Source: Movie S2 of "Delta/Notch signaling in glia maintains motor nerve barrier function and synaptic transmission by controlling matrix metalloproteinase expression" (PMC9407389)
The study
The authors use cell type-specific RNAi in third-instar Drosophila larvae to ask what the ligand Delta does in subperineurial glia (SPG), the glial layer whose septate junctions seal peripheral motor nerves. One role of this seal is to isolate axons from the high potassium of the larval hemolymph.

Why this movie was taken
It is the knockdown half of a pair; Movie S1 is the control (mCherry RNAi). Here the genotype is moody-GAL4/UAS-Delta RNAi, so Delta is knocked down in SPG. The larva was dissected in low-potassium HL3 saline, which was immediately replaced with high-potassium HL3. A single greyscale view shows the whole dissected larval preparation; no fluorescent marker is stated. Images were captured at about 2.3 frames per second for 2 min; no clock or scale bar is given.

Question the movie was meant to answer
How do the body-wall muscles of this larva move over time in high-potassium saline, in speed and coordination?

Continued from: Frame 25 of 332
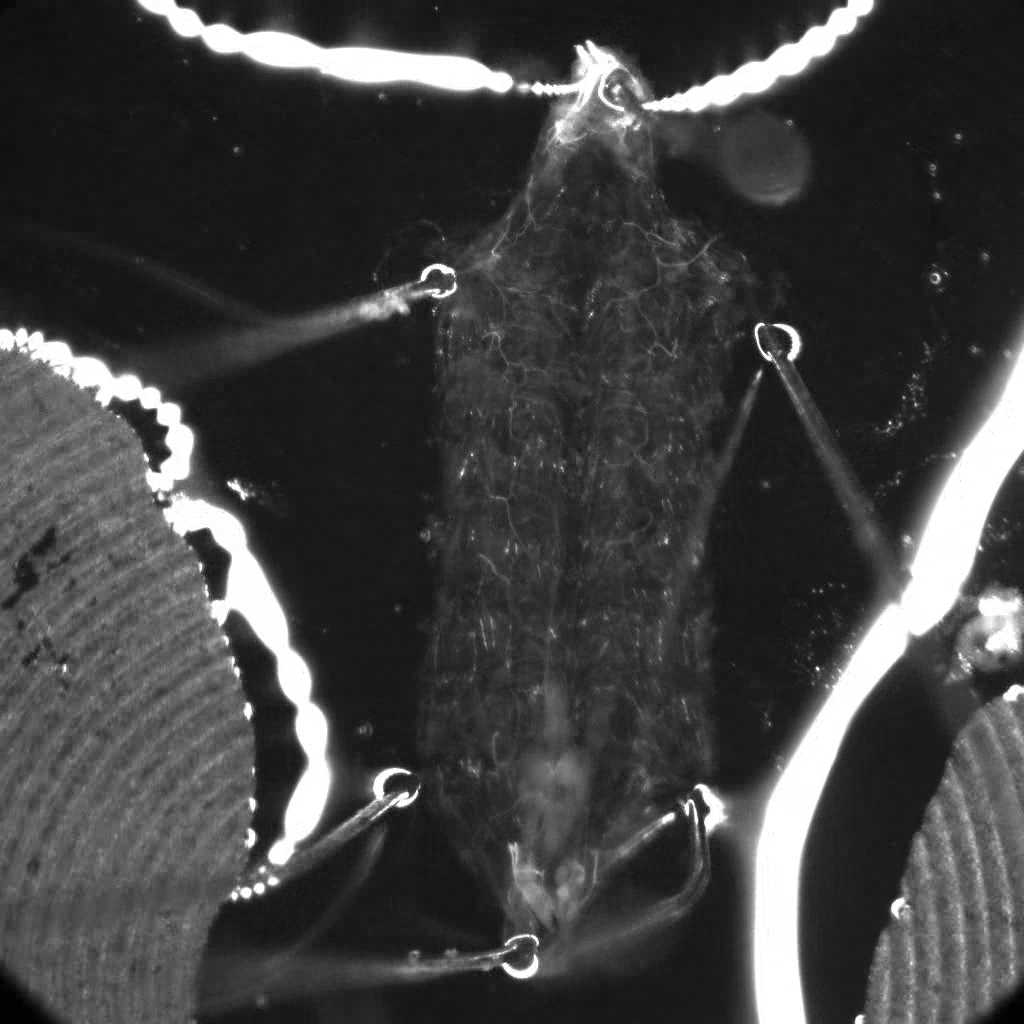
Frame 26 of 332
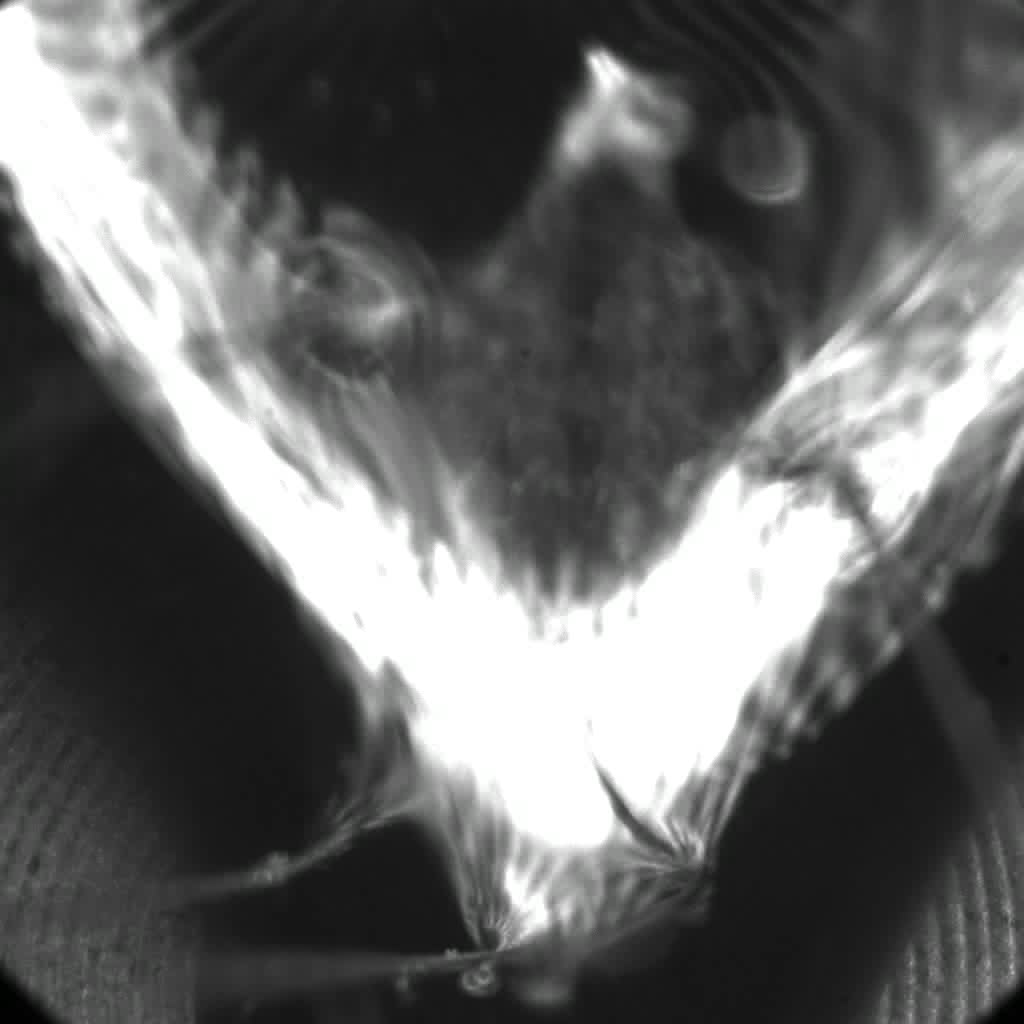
The saline around the neuromuscular system is now probably being moved on a large scale, and this is the strongest candidate so far for the main potassium exchange. Within a single frame, about 0.4 seconds, glare from a steep, moving fluid surface covers the anterior half, hiding the presumed brain and cord, while ripples appear beyond the posterior end and the old saline margins vanish. The frame does not show whether fluid is arriving or leaving, so no zero point for the challenge can be set until the bath settles.

The posterior prongs and the loose lobe beside them stay almost in place, so there is no sign of whole-body shortening. Creases radiating from the anterior pins probably reflect fluid or tissue pulled by surface tension, not contraction. Muscle activity beneath the glare cannot be judged. Any movement soon afterward could be a mechanical or sensory response to flow, so early twitches would not by themselves show a leaking glial barrier.

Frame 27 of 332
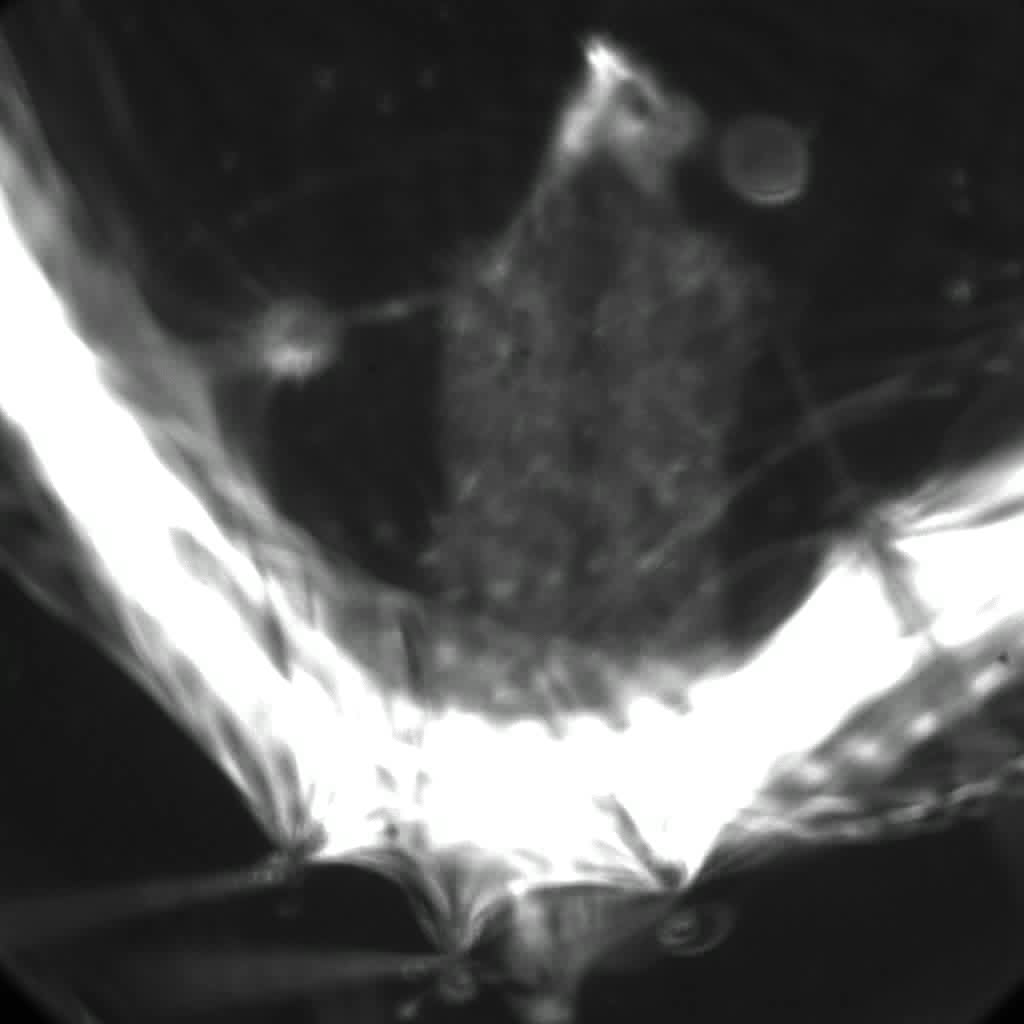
High-potassium saline is now probably sweeping across the fillet, which would bring the nerves and muscles to the start of the real challenge. In one frame, about 0.4 seconds, the steep fluid edge moves toward the anterior pins and bows outward between them. Behind it, the posterior and middle body wall comes back into view, still blurred by the moving surface. An advancing edge fits refilling better than draining, though the liquid itself cannot be identified.

The body-wall muscles in the uncovered region show no gross contraction: both margins run nearly straight, no segment bunches, and the posterior end stays almost in place. The blur hides the fine tracheae, so small twitches could not be seen. The presumed brain and cord and the anterior muscles remain hidden under the glare, so a wave starting there would be missed. Even if potassium has arrived, so short an exposure cannot test the glial seal, and directly exposed muscle may need longer too.

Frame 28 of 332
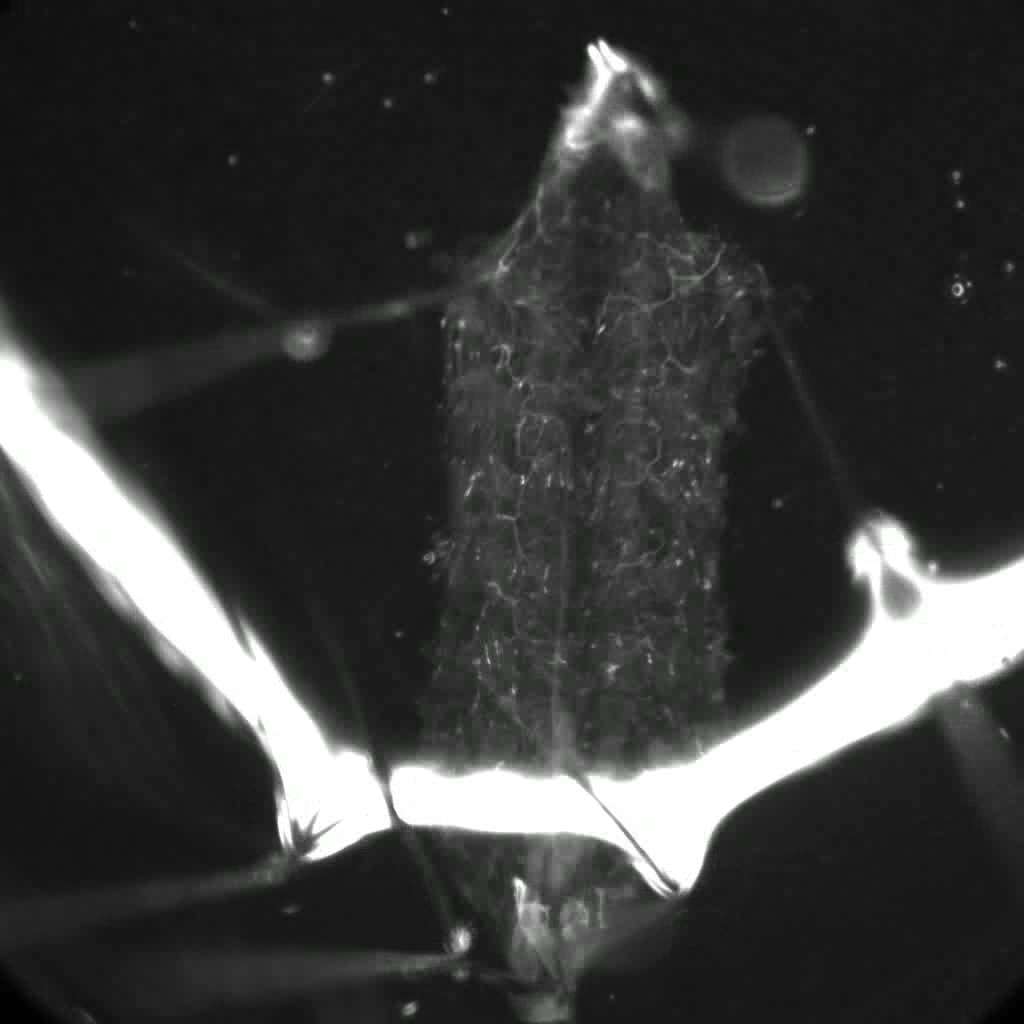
The neuromuscular system is still mechanically quiet as the new saline, probably high in potassium, covers more of the fillet. Over about 0.4 seconds the inner fluid edge moves further toward the anterior pins and narrows into a band between them, consistent with continued filling, though the liquid cannot be identified. Nearly all the segments behind it are now clear.

The muscles there show no bunching or wave: the body margins stay nearly straight and the posterior prongs stay in place. The sharply resolved tracheae reflect a flatter fluid surface, not a change in the muscles. A thin midline strand trailing posteriorly from under the band may be the segmental nerves, the site where the glial barrier matters, but its seal cannot be seen. The anterior segments under the band remain unreadable.

Exposure is still too brief to judge a Delta-dependent leak.

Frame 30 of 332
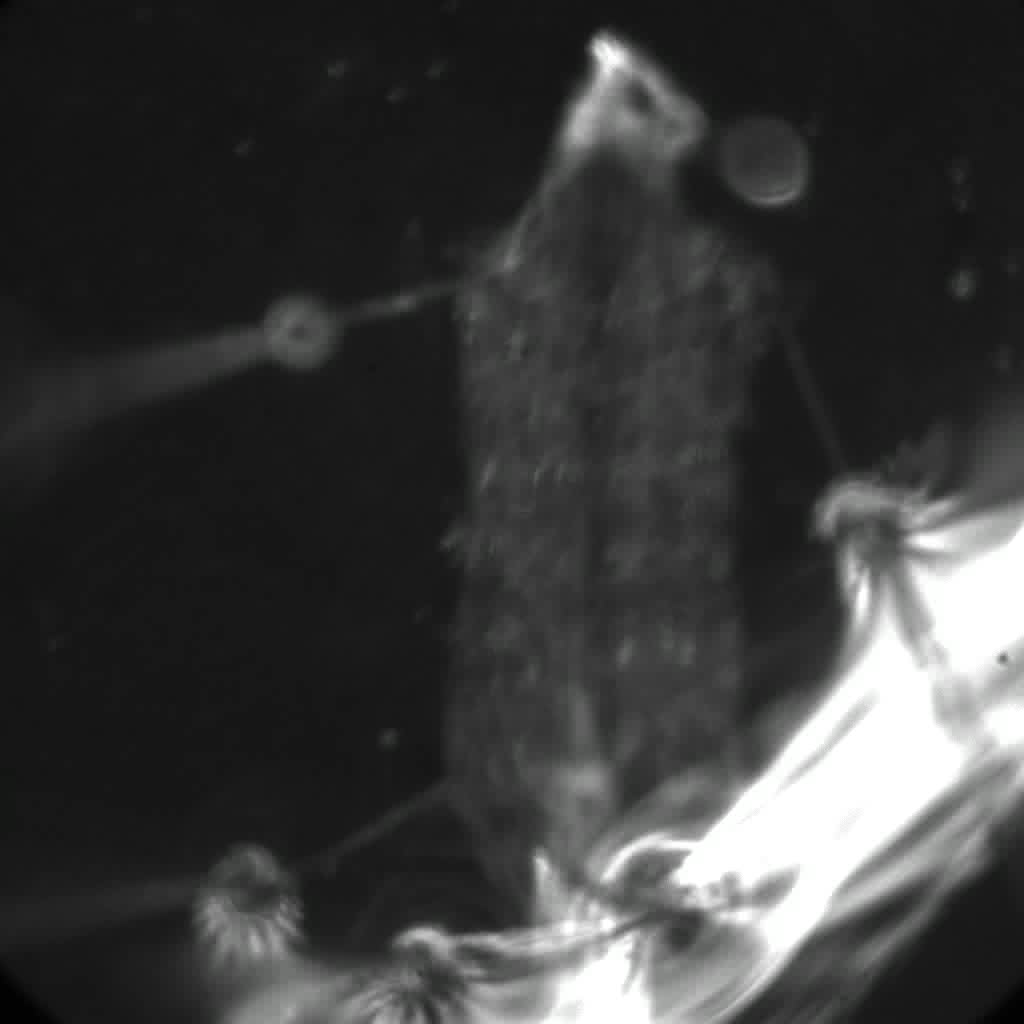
The fillet, including its anterior nervous tissue, is now probably covered by the new saline, so high potassium may be reaching the cord, segmental nerves and muscles together. The fluid edge barely advances at first, then sweeps past the anterior end in the last 0.4 seconds or so, uncovering the pale midline tissue that is probably the brain and cord. This continues the filling inferred earlier, though the surface is still tilted and turbulent, so depth and mixing are uneven.

The muscles show no wave or contracture: the rows of segmental landmarks keep nearly the same spacing, and the body keeps its width. A slight sideways displacement involves many segments together, which points to refraction or flow rather than patterned motor output. The moving surface also blurs the tracheae, so small twitches could be missed. Even with potassium present, this exposure is too short for the stillness to show that the glial seal is intact or leaking; the coming seconds matter more.

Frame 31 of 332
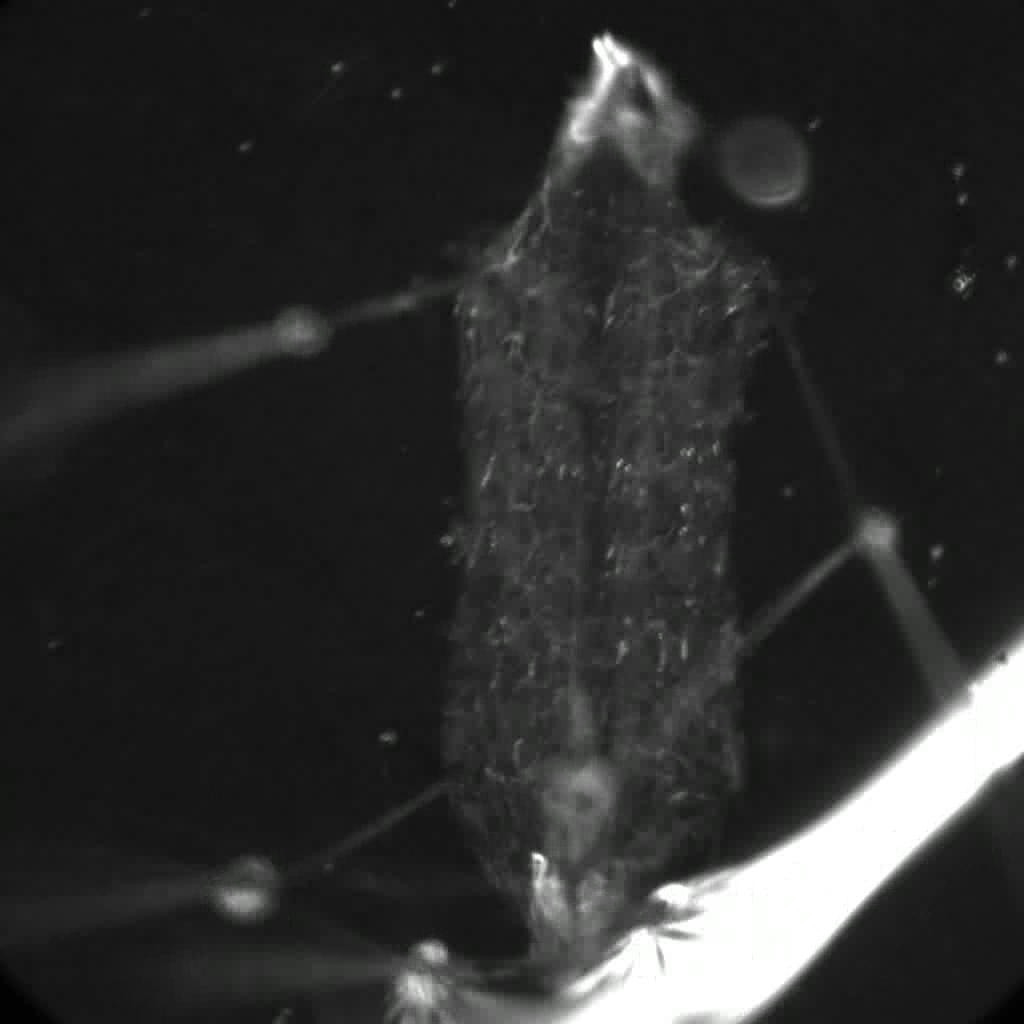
The nerves and muscles are now probably bathed along the whole fillet in the new saline, so the high-potassium challenge can reasonably be timed from about here, roughly 13 seconds in. Within about 0.4 seconds the steep fluid edge retreats beyond the anterior end, and the rings around the pins shrink to small beads, as expected when fluid deepens and its surface flattens. Fluid is still moving near the anterior pins, and its potassium level cannot be read from the frames.

The body-wall muscles remain relaxed through this arrival. The sharper view shows tracheae and segmental rows at unchanged spacing, with both margins where they were, so the blur and displacement at frame 30 were optical. The rounded tissue tapering into a midline strand also reappears intact, supporting its identity as brain and cord. Muscle shows no immediate contracture, and potassium has had too little time to reveal whether Delta-depleted glia leak.

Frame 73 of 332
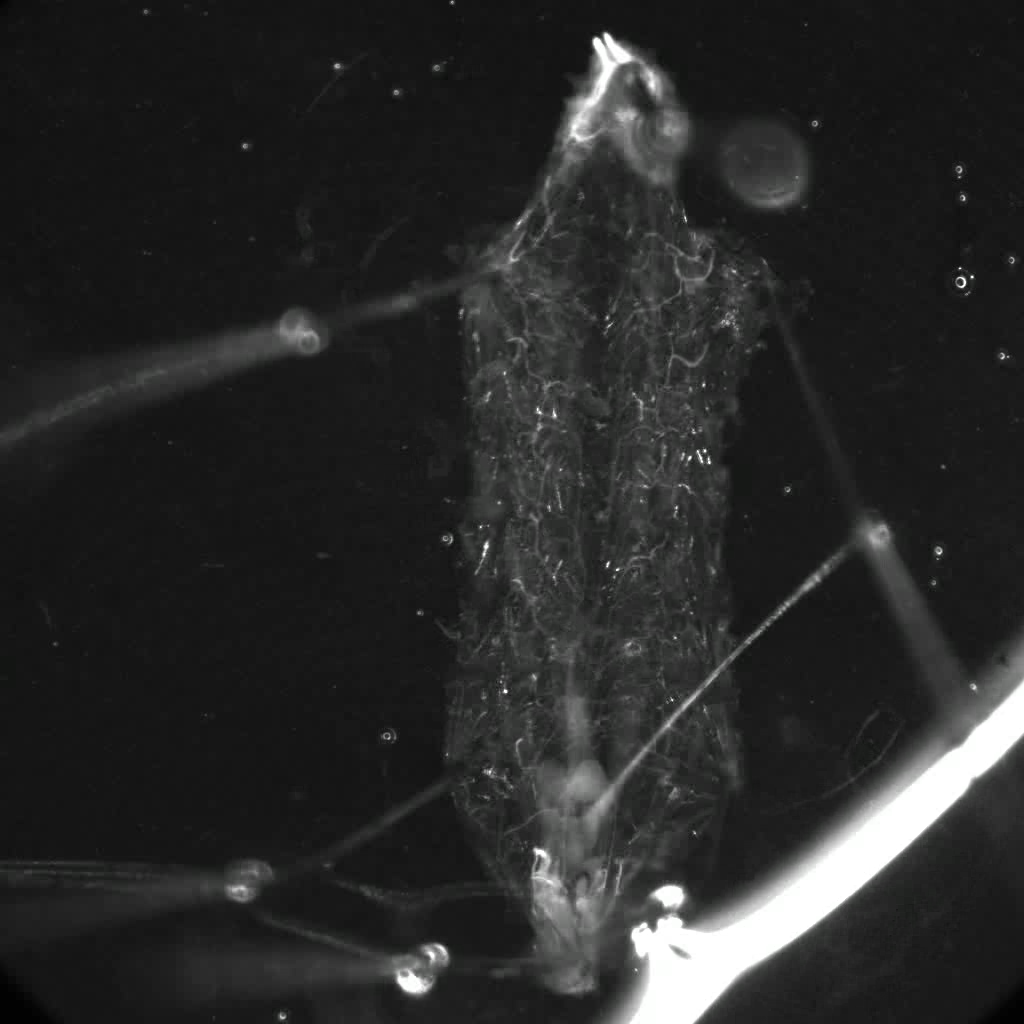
The muscles of the anterior half are probably shortening slowly and then holding, the first mechanical response since the likely potassium exchange about 18 seconds ago. From about 2 s after the fluid settles until about 13 s, mid-body landmarks slide toward the head by roughly 1% of body length and then stop. The two ends, the brain and specks in the dish hardly move, so settling fluid is a poor explanation. The segments beside the cord are compressed, by about 10% at the narrowest zone, and more posterior ones are drawn out slightly.

Tone seems to rise elsewhere too: the mid-body narrows by 2-4%, and a tracheal loop in a posterior segment closes from an open curve to nearly a ring. Tracheal tufts beside the cord and in the middle segments gather and spread, which suggests weak local twitches on top of this tone. No band of shortening travels along the body, so this is not a peristaltic wave.

The glial septate junctions normally stop just before the first synaptic bouton (PMC3362601), so bath potassium can reach muscle and terminals in any genotype. The slow tone could come from there, or from axons depolarized behind a leaky Delta-depleted seal; the lack of a wave may mean blocked commands or a cord that was already quiet.

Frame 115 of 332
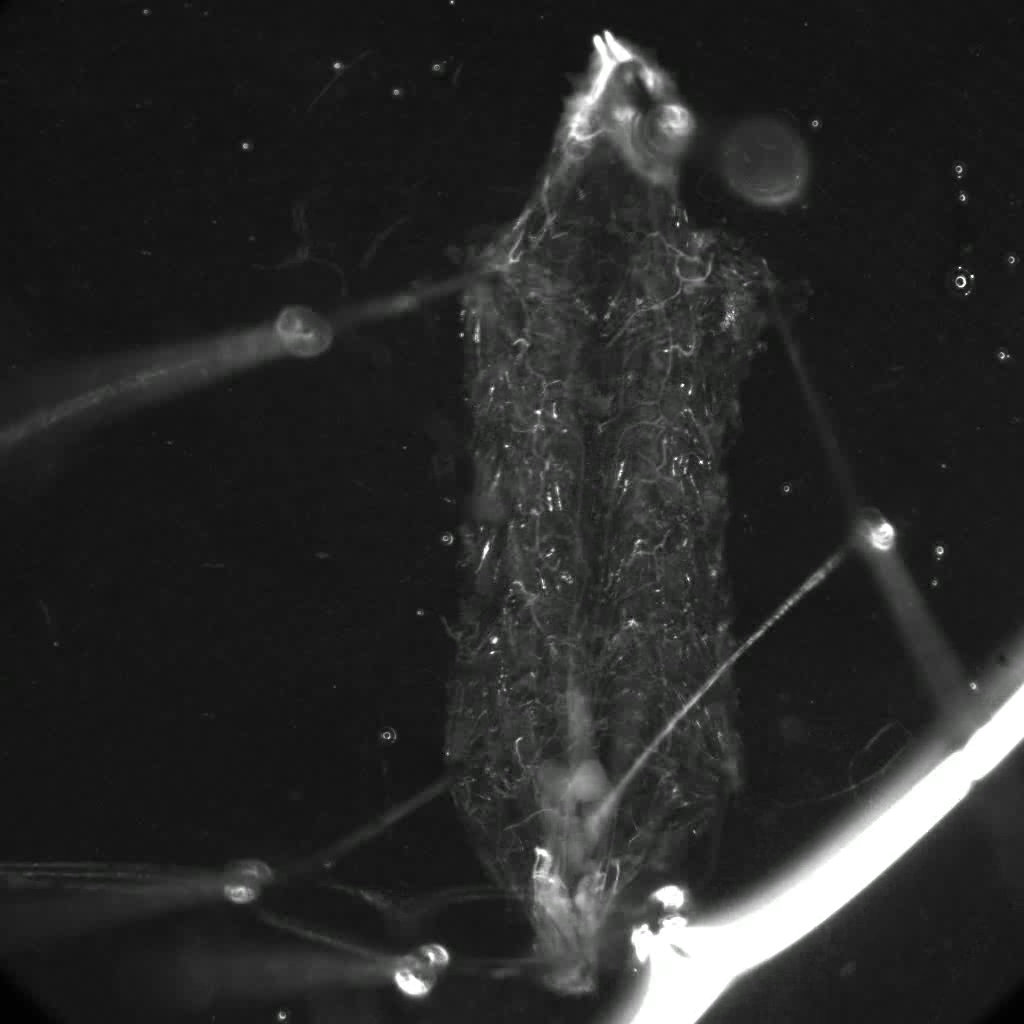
The body-wall muscles are contracting weakly and locally, some 36 seconds after the likely potassium exchange. Tracheal branches and bright glints in the middle segments rearrange on both sides of the midline, and a tuft beside the cord brightens, disperses and gathers again a little further posteriorly. Meanwhile the pins, the particles in the dish, the brain lobes and both body ends barely move, so optics is a poor explanation. In a posterior segment, a trachea next to the ring-shaped loop keeps folding up, as if local tone there were still rising.

The outline barely changes, so shortening is shallow, and the mid-body stays close to the headward position it had already taken. No front of shortening passes from segment to segment, even between successive frames.

This activity counts against complete silencing of the muscles so far. Some motor axons may still be conducting, or leaking potassium may be making them fire erratically before sodium channels inactivate. Directly depolarized muscle or terminals could also twitch without commands from the cord. Only the control can say whether Delta loss has altered this movement.

